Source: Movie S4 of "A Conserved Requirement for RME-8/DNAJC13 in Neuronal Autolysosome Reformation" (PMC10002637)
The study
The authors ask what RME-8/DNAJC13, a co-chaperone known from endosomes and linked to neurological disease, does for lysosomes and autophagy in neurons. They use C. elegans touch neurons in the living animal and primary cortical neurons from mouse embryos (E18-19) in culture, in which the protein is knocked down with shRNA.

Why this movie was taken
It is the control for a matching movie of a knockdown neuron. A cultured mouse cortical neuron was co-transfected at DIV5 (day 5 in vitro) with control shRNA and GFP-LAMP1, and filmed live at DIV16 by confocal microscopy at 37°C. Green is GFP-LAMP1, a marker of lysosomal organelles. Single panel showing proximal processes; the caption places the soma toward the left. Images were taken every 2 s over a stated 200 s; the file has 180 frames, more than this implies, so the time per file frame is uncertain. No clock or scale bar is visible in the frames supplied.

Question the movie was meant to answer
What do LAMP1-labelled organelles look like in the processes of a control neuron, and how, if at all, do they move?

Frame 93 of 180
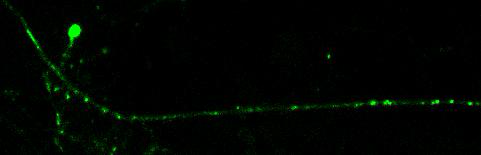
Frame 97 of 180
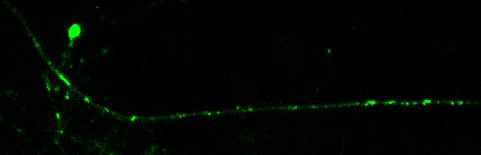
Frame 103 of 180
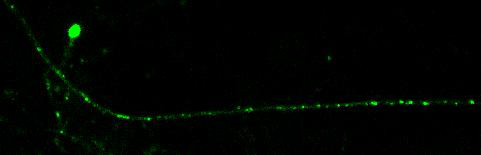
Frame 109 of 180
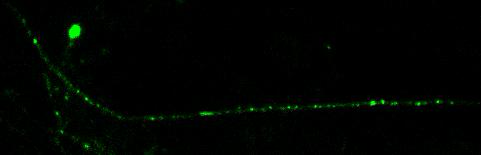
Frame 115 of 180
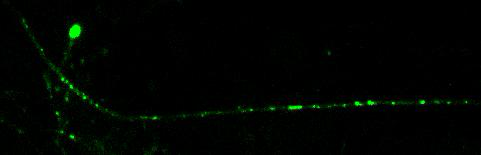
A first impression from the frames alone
Shared slow zones: the elongated carrier hesitates where other LAMP1 organelles also stop. Seen: the elongated carrier hardly advances over frames 115-119. A dim punctum is found at that midway place in frames 1, 21, 26, 31, 41, 90, 93 and 108. A bright inward organelle is slow there at frame 149, and signal is still there at frames 154 and 159. The carrier slows again and bows at frames 128-129 close to where a large organelle parks over about frames 154-167, and a bright signal lies nearby at frame 180. Inference: the process may contain fixed zones that slow cargo of either direction and of different shapes, rather than chance traffic jams. Candidates are en passant boutons, branch points, mitochondria, ER contacts or microtubule ends. Lysosome pausing at boutons and microtubule discontinuities is known in general. What would be less familiar is one zone holding a docked organelle and also stalling an elongated outward carrier.

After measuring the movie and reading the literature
Long carrier pauses; shared stops remain unproven
In one control mouse neuron, a long, fast, outward-moving lysosome-like carrier stopped for five frames on top of a small parked organelle and slowed again further out, but it passed 8 of 11 other or similar organelle sites at normal speed, and the movie cannot settle whether some places act as shared slow zones.

What cannot be tested comes first. There is no marker for actin, microtubule ends, synapses, mitochondria or ER, and the only related movie (knockdown) is filled by tubules, so neither cause nor repetition can be checked. The claim covers one carrier in one process.

Lysosome-related organelles normally travel neuronal processes in runs and pauses. Here one elongated LAMP1 body, 12-19 px long, runs outward in frames 91-131 at about 15.8 px per frame. It stops at s~334-350 in frames 115-119 and then resumes full speed. It slows once more in frames 127-129, with steps of 9, 8.5 and 5.5 px. Nearby cargo keeps moving and drift is small, so this is real. The "bow" is a 1 px shift seen elsewhere without slowing.

The midway punctum is real: a resident at s=340 in 87% of frames 1-90. The carrier stopped over it, and a brighter organelle sat there in frames 147-162, probably having come inward. The outer organelle parked at s~483 after moving outward, not inward.

Does this show shared slow zones? Of 11 sites checked, the carrier stopped at one, slowed at two within one stretch, and passed eight at normal speed, including brighter residents. A body its size stopped at random overlaps a resident 57% of the time. Tracked pauses show no clustering (10 pairs against 18.9 expected), nor after adding visible events (25 against 29.8). But that tracker recovered as few as 4 of 24 injected pauses and missed the carrier's own stall, so its negative result is weak. A tracker-free count of 73 stationary episodes leans the other way: recurrence exceeds a local-shift null (p=0.013) but not a uniform one (p=0.14), and weakens for short episodes. The most revisited place, s~480-485, is where the carrier slowed. Flickering dim residents could produce some of this. The verdict on shared zones is therefore "cannot tell".

The source paper describes S4 only as small puncta moving mainly toward the soma; neither its two cortical-neuron figures nor its supplement shows pausing positions. The nearest paper opened already shows LAMP1 lysosomes and another cargo stalling at fixed actin patches in dendrites of this age, and recurring pause sites for both directions are known in worm axons. What is left as new is a single example of a long outward carrier halting over a parked organelle. A decisive test would film many carriers in labelled processes.

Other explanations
(1) Fixed places shared by cargo, about 30%. For: resident, stall and later docking at s~341; s=341 in the top 8% for dwell of tracked crossers (n=5, driven by one); with visual events added, only 9% of places have as many pauses within 8 px as s=341 and 20% as many as s=482 (but those events were picked by eye and include the claimed ones); s~480-485 most revisited. Against: 4 of 5 tracked crossers spend only 1-3 frames at s=341; dwell of crossers at s=482 is unremarkable (70% of sites equal or exceed it); uniform null not exceeded (p=0.14); effect weakens for short episodes, so flicker of dim residents splitting one organelle into several episodes may contribute.
(2) Head-on traffic, about 10%. For: leftward puncta meet the carrier around frames 113-115 and beaded signal abuts its front in frames 117-119. Against: many encounters without a stop.
(3) Tethering or exchange with the resident: a possible cause within the above, under 10%. For: s=340 peak slightly lower just after (76 against 93-98). Against: small change, compressed video.
(4) Artefact (drift, duplication, blur), under 3%: neighbouring cargo keeps moving in frames 115-119.
(5) Outer coincidence not independent: signal is left near s~484 as the carrier moves on (frames 129-135); its relation to the later parked organelle is unresolved.

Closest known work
Nearest, PMC6669925 (opened by passages): LAMP1-eGFP lysosomes in DIV16-17 hippocampal dendrites pause at F-actin patches, and KIF17-driven peroxisomes also stall there; myosin Va implicated in long stalling. Same: marker, culture age, shared stopping places for different cargo. Different: actin labelled, shifted-mask control, no elongated carrier described in the passages read. Left as new: only one example of an elongated outward carrier stopping over a parked LAMP1 organelle.
PMC7873188 (opened): vesicle precursors in worm axons pause at recurring sites taken as microtubule ends in both directions, about 73% traversing.
PMC6823667 (opened): review; stationary cargo and actin-rich regions impede moving cargo of any type, citing Sood 2018. It lists Che 2016, 'Cargos slow down when crossing stationary organelles' (PMC4695265; attempted, unavailable; title only).
PMC9718525 (opened): LAMP1 organelles in axons in vivo, 2.37 um/s anterograde, 13% pausing; DCVs pause at synapses.
PMC8302662 (abstract only): ER-lysosome contacts in a pre-axonal region.

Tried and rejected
Rejected: drift, duplication and blur; the 'bow' as distinctive; residents as general barriers (8 of 11 sites crossed at normal speed).
Withdrawn from my first version: that the tracked clustering test refutes shared zones. Injection shows it misses many pauses (fast bright 4/24, slow bright 22/24) and it missed the two visible events at s~341. Its earlier control (100% power at half shared, 43% at 30%) only tested the statistic, not detection.
Against my reading: tracker-free recurrence above a local-shift null (p=0.013 and 0.020) and s~480-485 as the most revisited place. Several nulls and subsets were tried with no correction for multiple testing, and the episode detector had no injection control.
Limits: only s>205 tested; sites within 5 px of s=297 and 419 excluded.

